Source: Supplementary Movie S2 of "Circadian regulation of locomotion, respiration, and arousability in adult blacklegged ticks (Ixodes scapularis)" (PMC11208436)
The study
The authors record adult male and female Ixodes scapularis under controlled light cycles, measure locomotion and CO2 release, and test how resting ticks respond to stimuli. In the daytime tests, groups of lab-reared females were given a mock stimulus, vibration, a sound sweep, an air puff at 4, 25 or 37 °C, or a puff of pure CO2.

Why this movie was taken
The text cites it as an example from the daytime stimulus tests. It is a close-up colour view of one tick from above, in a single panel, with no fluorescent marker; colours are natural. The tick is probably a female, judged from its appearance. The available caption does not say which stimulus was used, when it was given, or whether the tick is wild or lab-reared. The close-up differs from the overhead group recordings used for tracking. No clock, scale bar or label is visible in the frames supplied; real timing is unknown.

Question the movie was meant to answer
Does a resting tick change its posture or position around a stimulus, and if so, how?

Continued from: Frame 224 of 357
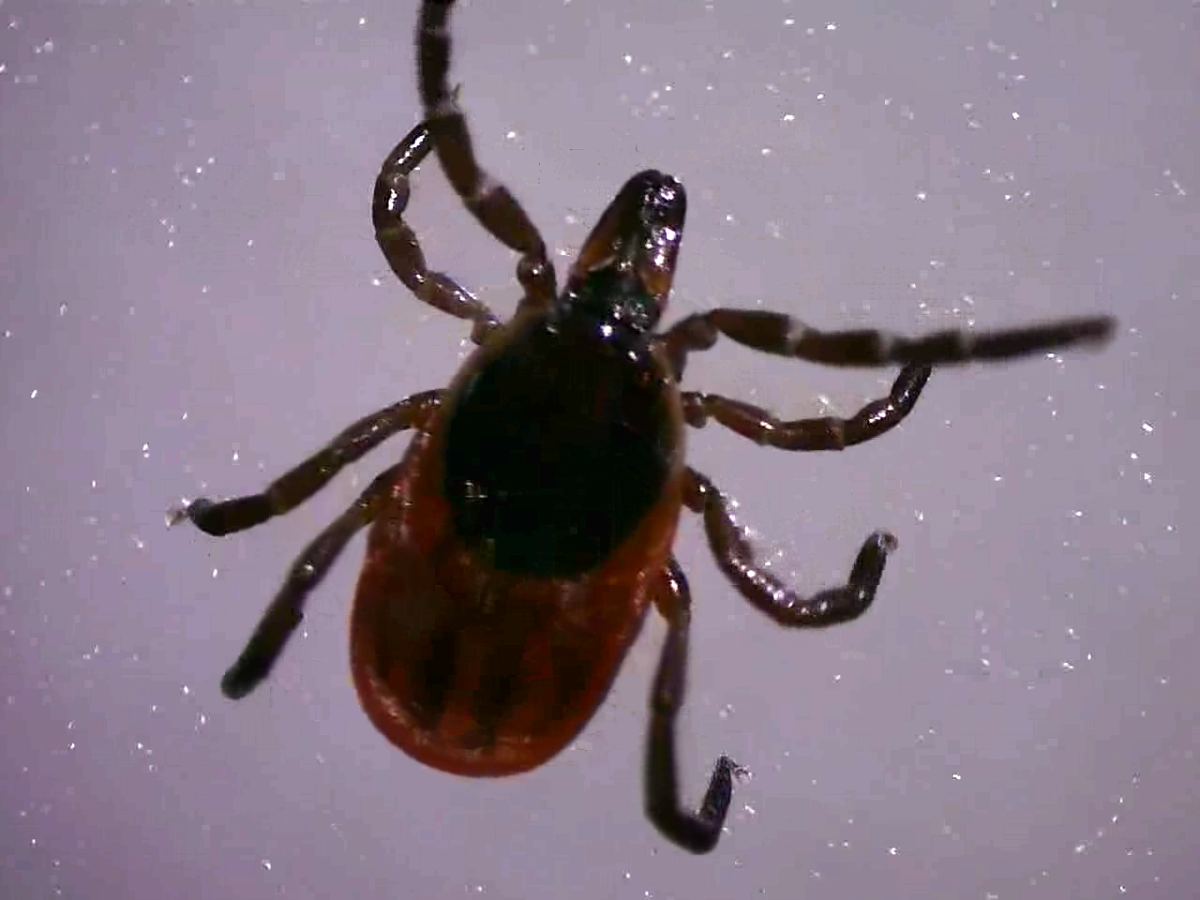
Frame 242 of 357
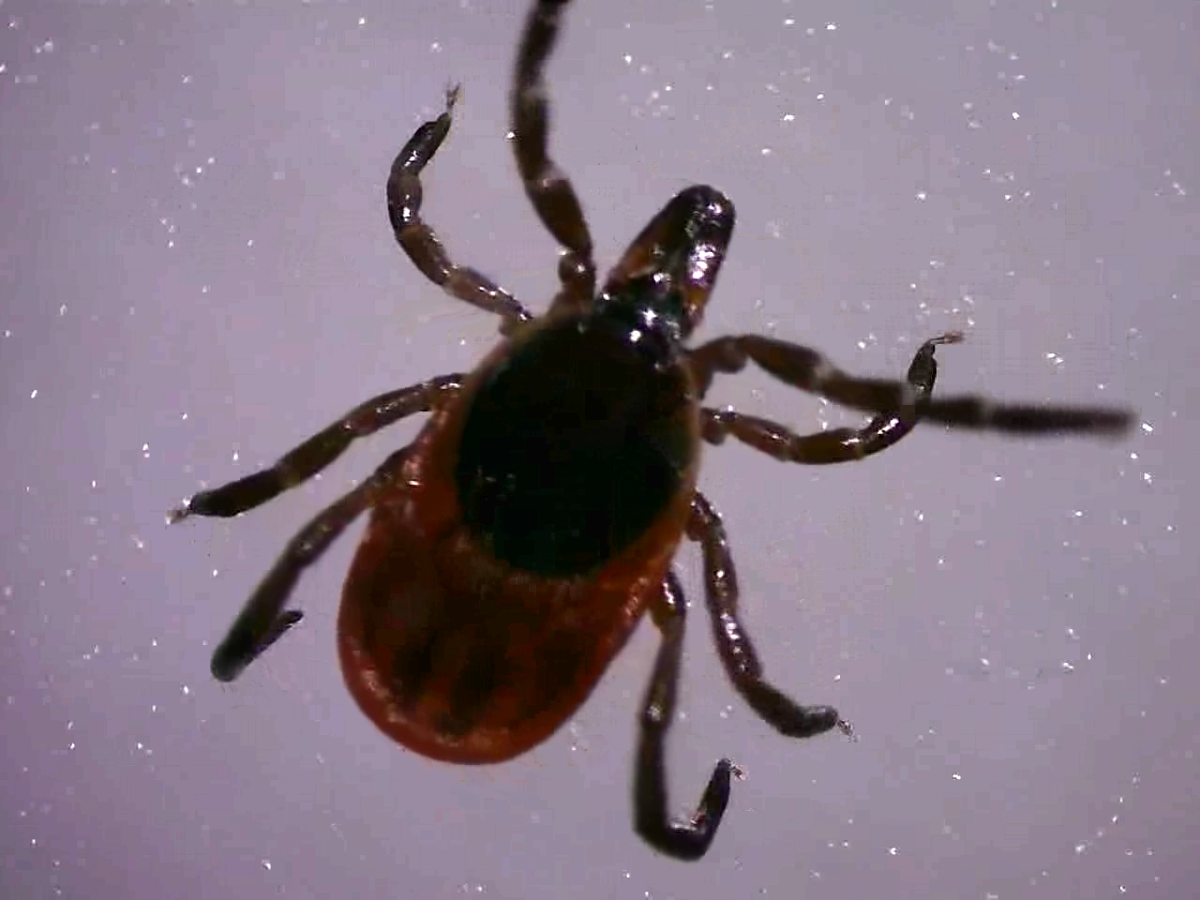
The tick completes a step of her right third leg while she goes on pivoting to her right. The unhooked foot swings quickly rearward as the leg unfolds from its tight curve. It then slows and stops with the claws extended outward and back, behind its old hold, keeping its place as the body turns, so it has very probably landed.

The direction fits a turn on the spot. As she rotates, planted right feet come to lie further forward relative to her body, so stepping them back restores the legs' reach. The right second leg stepped backward earlier in the same way. Both second tarsi, now uncovered by the forelegs, are still at their old holds, as are the left third and right fourth tips, giving support during the swing.

Her forelegs stay raised and turn mainly with her body, so the synganglion is probably still combining sensing with reorientation, not yet driving forward walking.

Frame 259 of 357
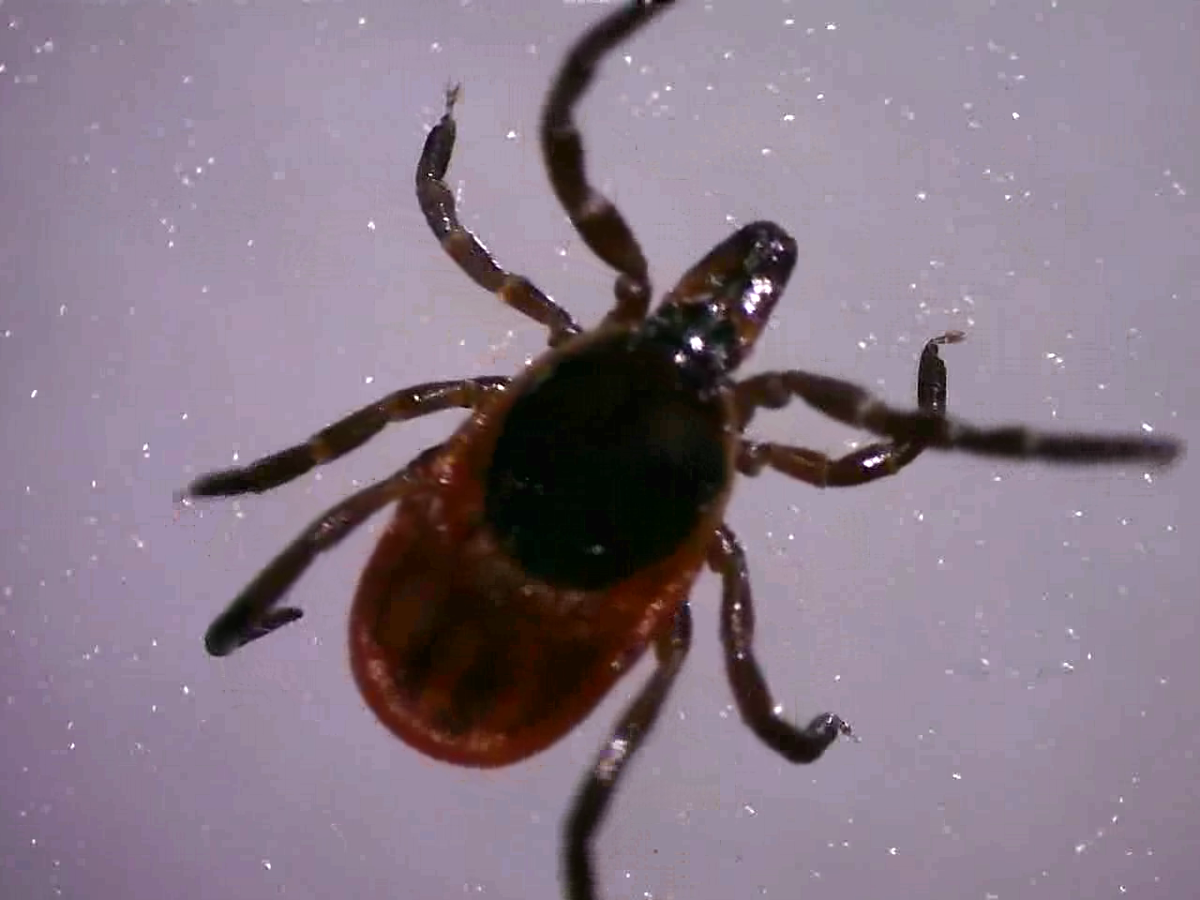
The tick passes the stepping sequence to her right fourth leg while she keeps pivoting to her right. Its claws first hold their old place under the turning body. Then the foot comes free, and the hooked leg unfolds quickly, swinging inward behind her abdomen. Its tip is now out of view, so landing cannot be judged.

Her right legs have now stepped in the order second, third, fourth, each taking its foot rearward. In other arthropods, forward walking usually runs back to front along each side, so this order probably reflects an inner side stepping backward during a tight turn.

The right second and third tarsi stay planted and their legs bend further as her body shifts toward them, so these flexors may be helping to pull. The left second and fourth tips also hold. The left third foot creeps forward at the very end, perhaps starting to unhook. Her forelegs stay spread, the left arching more toward the front, so sampling probably continues alongside the turn.

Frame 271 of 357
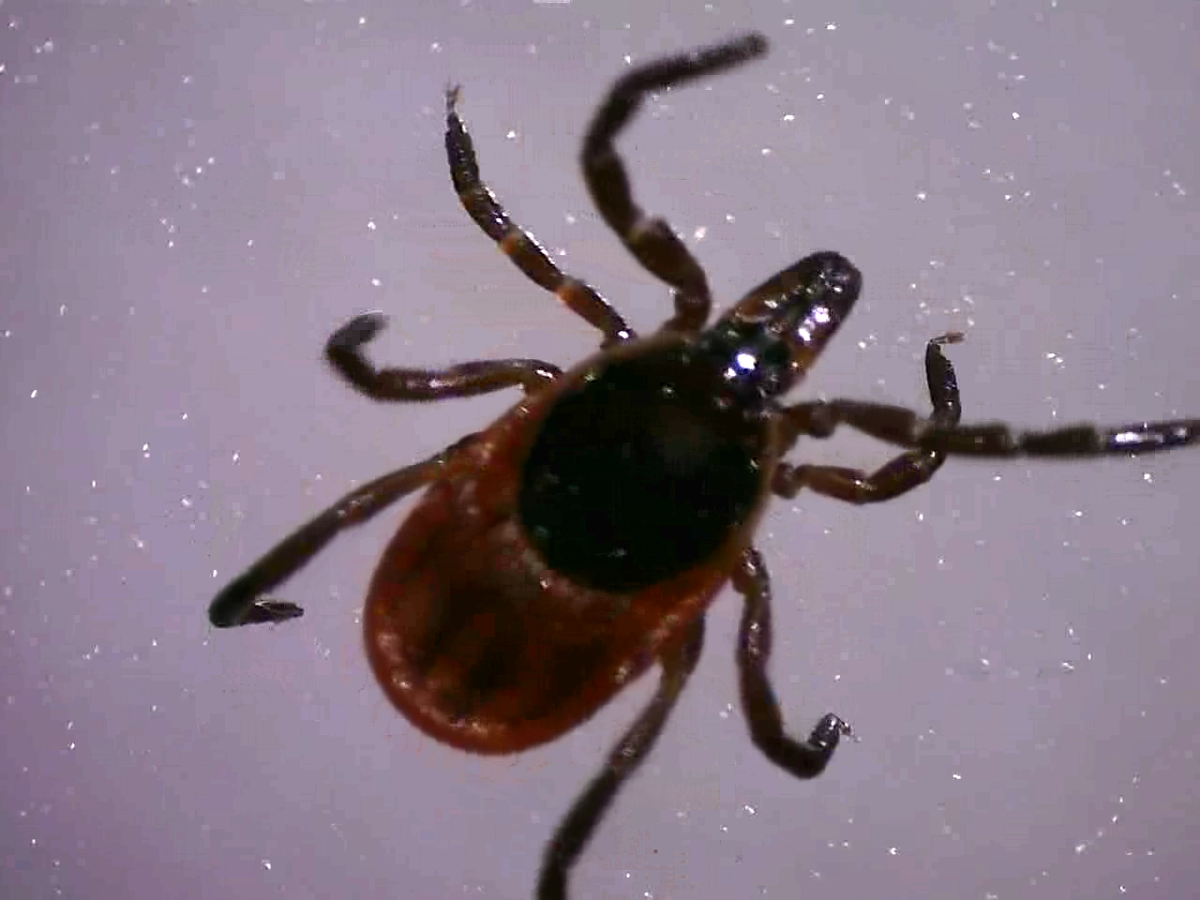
The tick now steps on the outer side of her turn: her left third foot, whose creep hinted at unhooking, comes free and swings quickly forward. The leg flexes into a tight hook, and its blurred tip curls in behind the second leg, probably raised, so it has not clearly landed. Outer foot forward after inner feet backward is what turning on the spot requires, which supports that reading of the right-side steps.

Support comes from the left second and fourth tips and the right second and third tarsi, which all hold. The left second leg straightens and the right second bends as her body pivots and shifts toward her right, with little forward progress. Left-side joint opening and right-side flexion probably still share the work.

Her left foreleg bends across toward the front, while the right one's outer part sharpens, probably dipping toward the substrate. The synganglion thus seems to run opposite stepping directions on the two sides while the forelegs keep sampling.

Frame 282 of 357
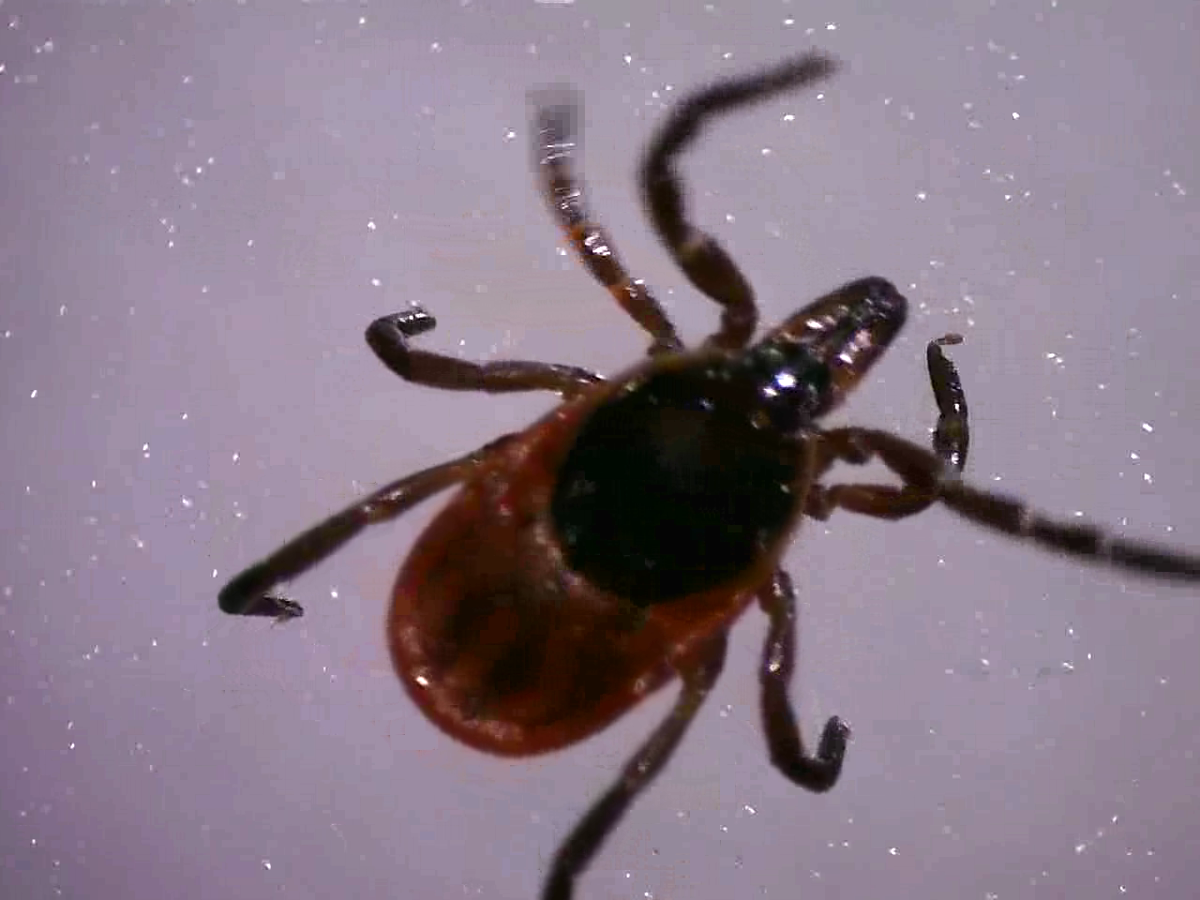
The tick passes outer-side stepping from her left third leg to her left second. The third foot completes its swing almost at once, then keeps its place as the body moves, so it has very probably landed; my earlier reading of it as raised now applies only to mid-swing. Only afterward does the second tarsus, a long-held anchor, come free, and by the end it blurs quickly forward, not yet landed. Having one foot set down before its neighbour lifts preserves support, probably through load signals from the leg's sense organs and coupling in the synganglion.

This back-to-front order mirrors the right side's front-to-back backward steps, fitting a turn on the spot, although the left fourth foot still holds. Her body rotates only slightly and shifts mostly sideways to her right, as the right second and third legs bend further over planted tarsi.

Her right foreleg sweeps outward and back, blurring as it probably rises from its dip, while the left moves mainly with the body. She is thus still sampling the side toward which she turns.

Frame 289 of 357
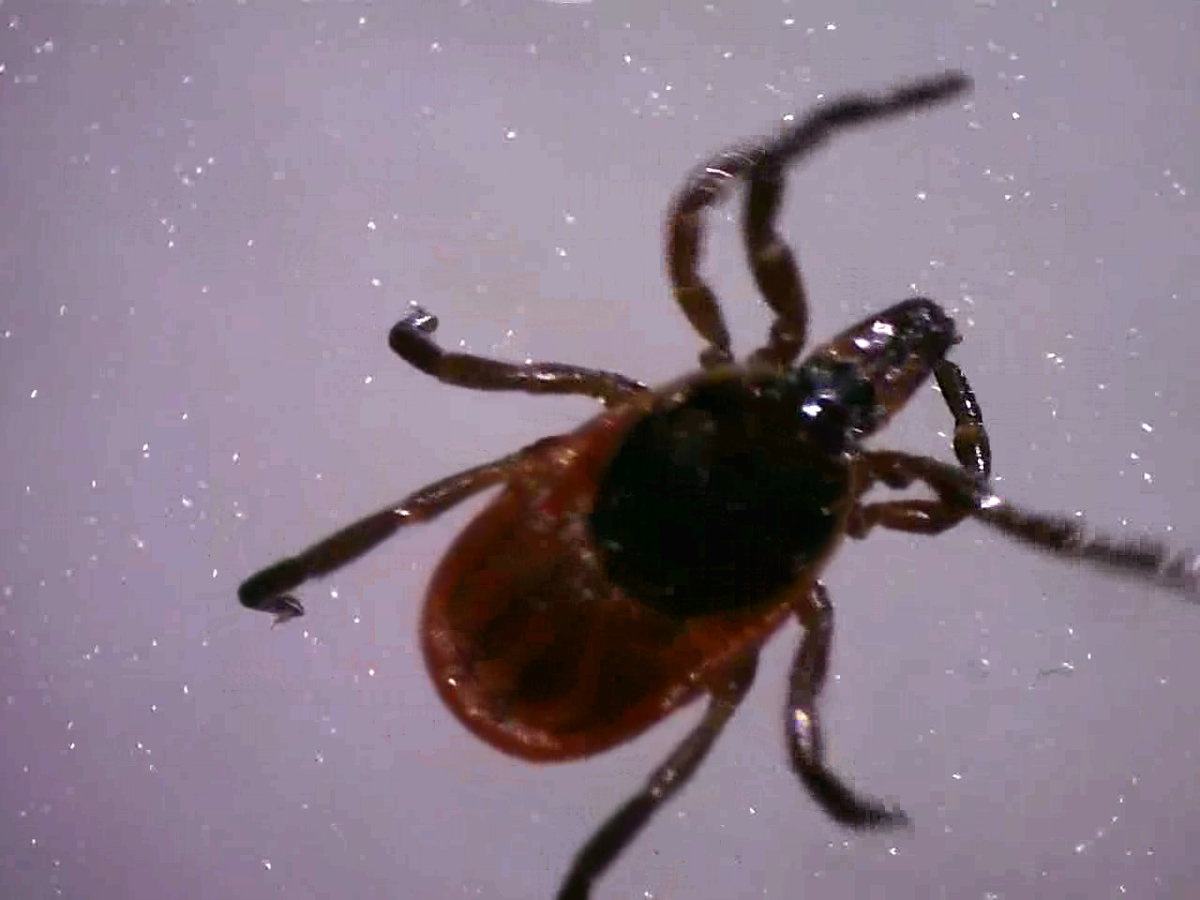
The tick carries her outer-side step forward and begins a new one on the inner side. Her left second leg bends as its foot sweeps forward and inward until the left foreleg hides the tip, so landing cannot be judged. Before that swing visibly ends, her right third foot uncurls from its hold and moves quickly outward and slightly back, still blurred at the end.

These diagonal legs overlapping in swing resemble the alternating leg sets of other arachnids, but the pattern is not a simple repeat: the right third now steps while the right second stays planted. Synganglion circuits may therefore time legs partly by load and stretch, not by a fixed order.

The left third and fourth feet hold, and her body shifts rightward and somewhat forward with little rotation, bringing the palps over the right second tarsus. The turn is probably blending into a diagonal sidestep. Her left foreleg sweeps toward the front faster than the body, so its Haller's organ is probably sampling the new path.

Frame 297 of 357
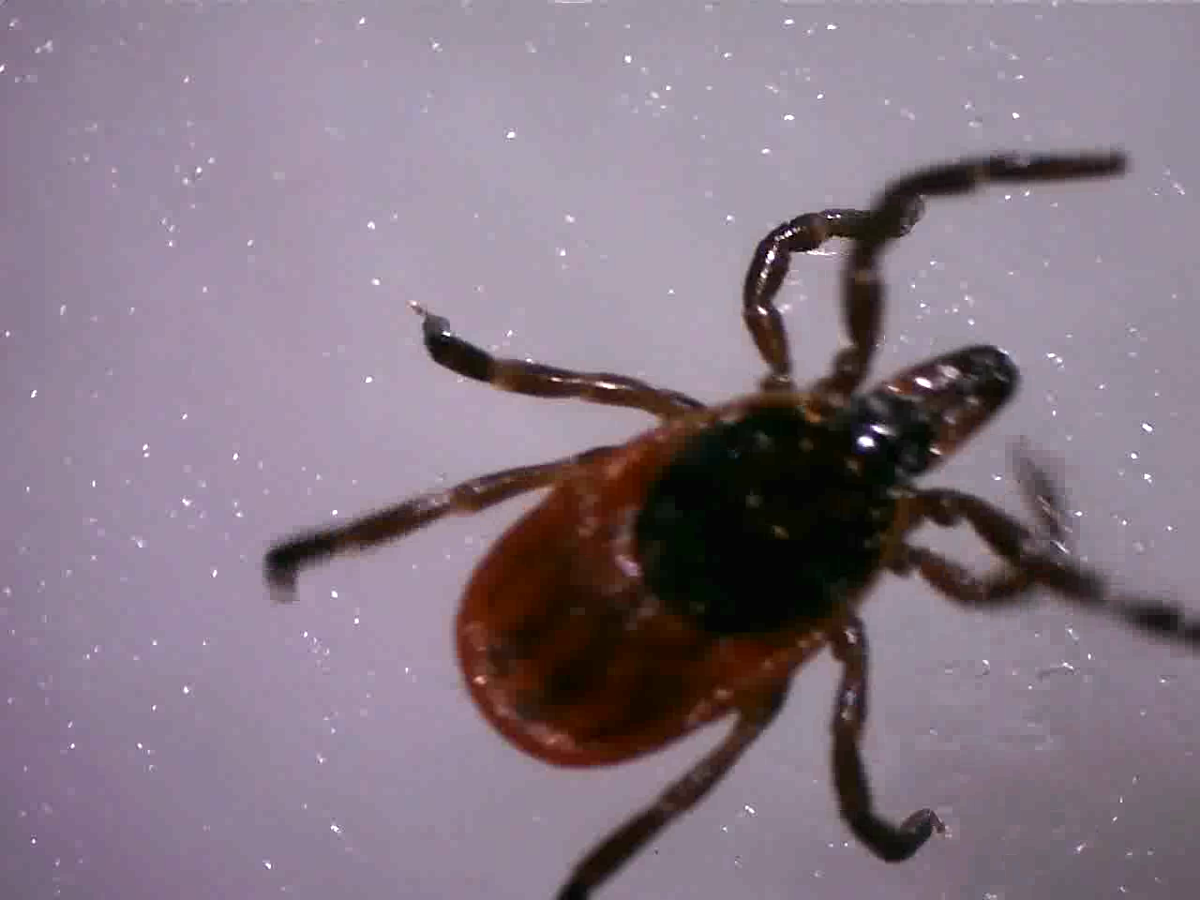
The tick hands support from one diagonal pair of feet to the next. Her left second foot emerges from behind the foreleg, slows and keeps its place as the body moves on; the right third foot stops too, claws outward. Both swings have therefore very probably ended in landings. Only then does the right second tarsus, held beneath the palps, come free and blur outward and back, still unlanded.

Fresh grips before release support my earlier suggestion that load and stretch signals help time stepping in the synganglion. The left third foot also holds, its leg opening from its hook as the body is drawn away. The left fourth tip shifts and blurs at the very end, perhaps unhooking.

Her body moves mostly toward her right, with some forward progress, and clear rotation resumes. She is still turning while sidestepping, rather than settling into a straight walk. The left foreleg swings ahead with the turn, so its Haller's organ probably keeps sampling the new heading.

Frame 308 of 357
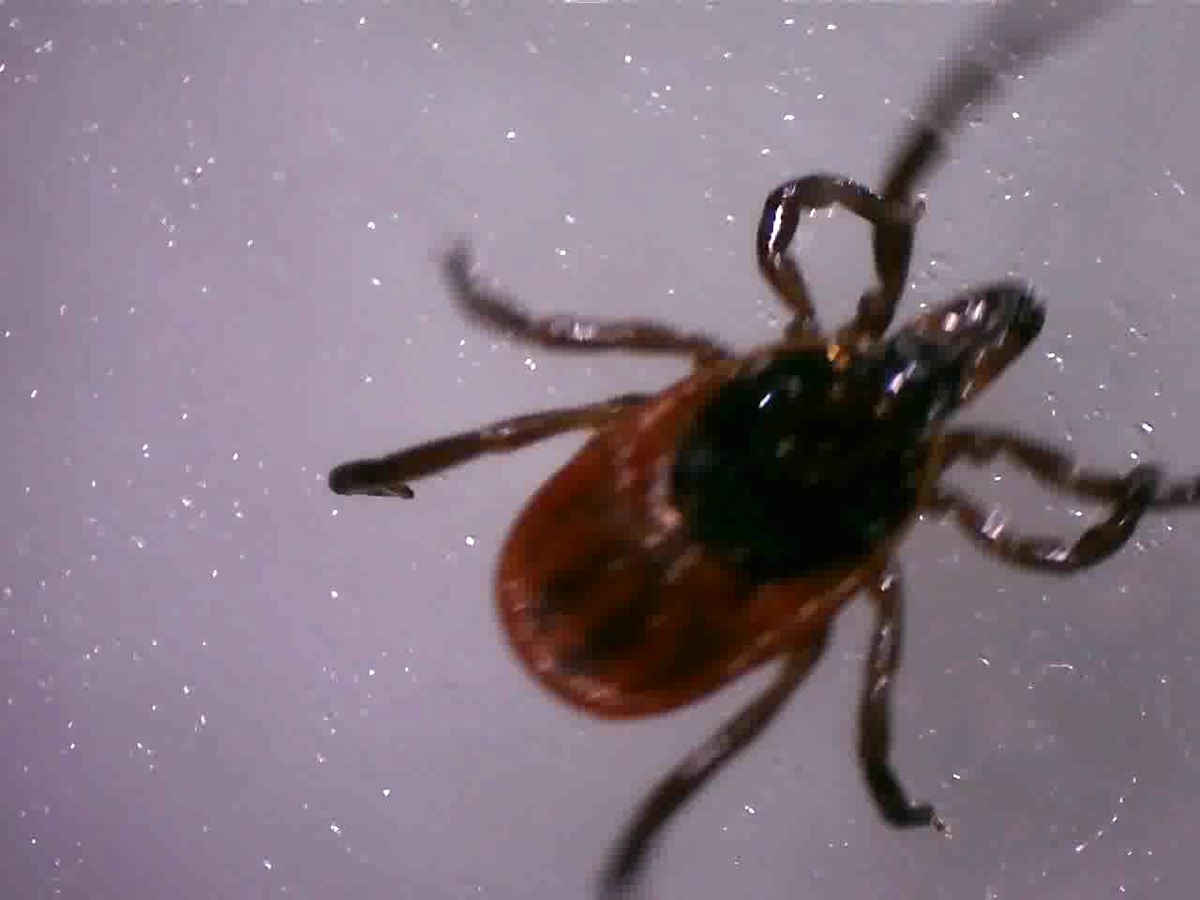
The tick passes from turning into a brief forward advance, her clearest so far. The hint of unhooking in the left fourth foot proves right: it swings quickly forward and lands while the right second foot is still in the air. That foot swings outward and back, then comes forward a little and settles, claws sharp, clear of the palps. After a last sideways slide her body stalls until both feet hold, then surges forward and partly to her left. Her heading stops turning right and swings back by a few degrees, so the rightward turn has ended.

The right third leg opens over its fixed foot, so extension there is probably helping to push her forward. The left third foot then comes free and blurs forward. This fourth-then-third order on the left fits forward walking in other arachnids, suggesting that the synganglion is shifting from pivoting toward a walking rhythm, though one surge is not yet a sustained gait.

Both forelegs meanwhile sweep toward her left, faster than the body, so the Haller's organs are probably leading, or at least moving with, the change of direction.

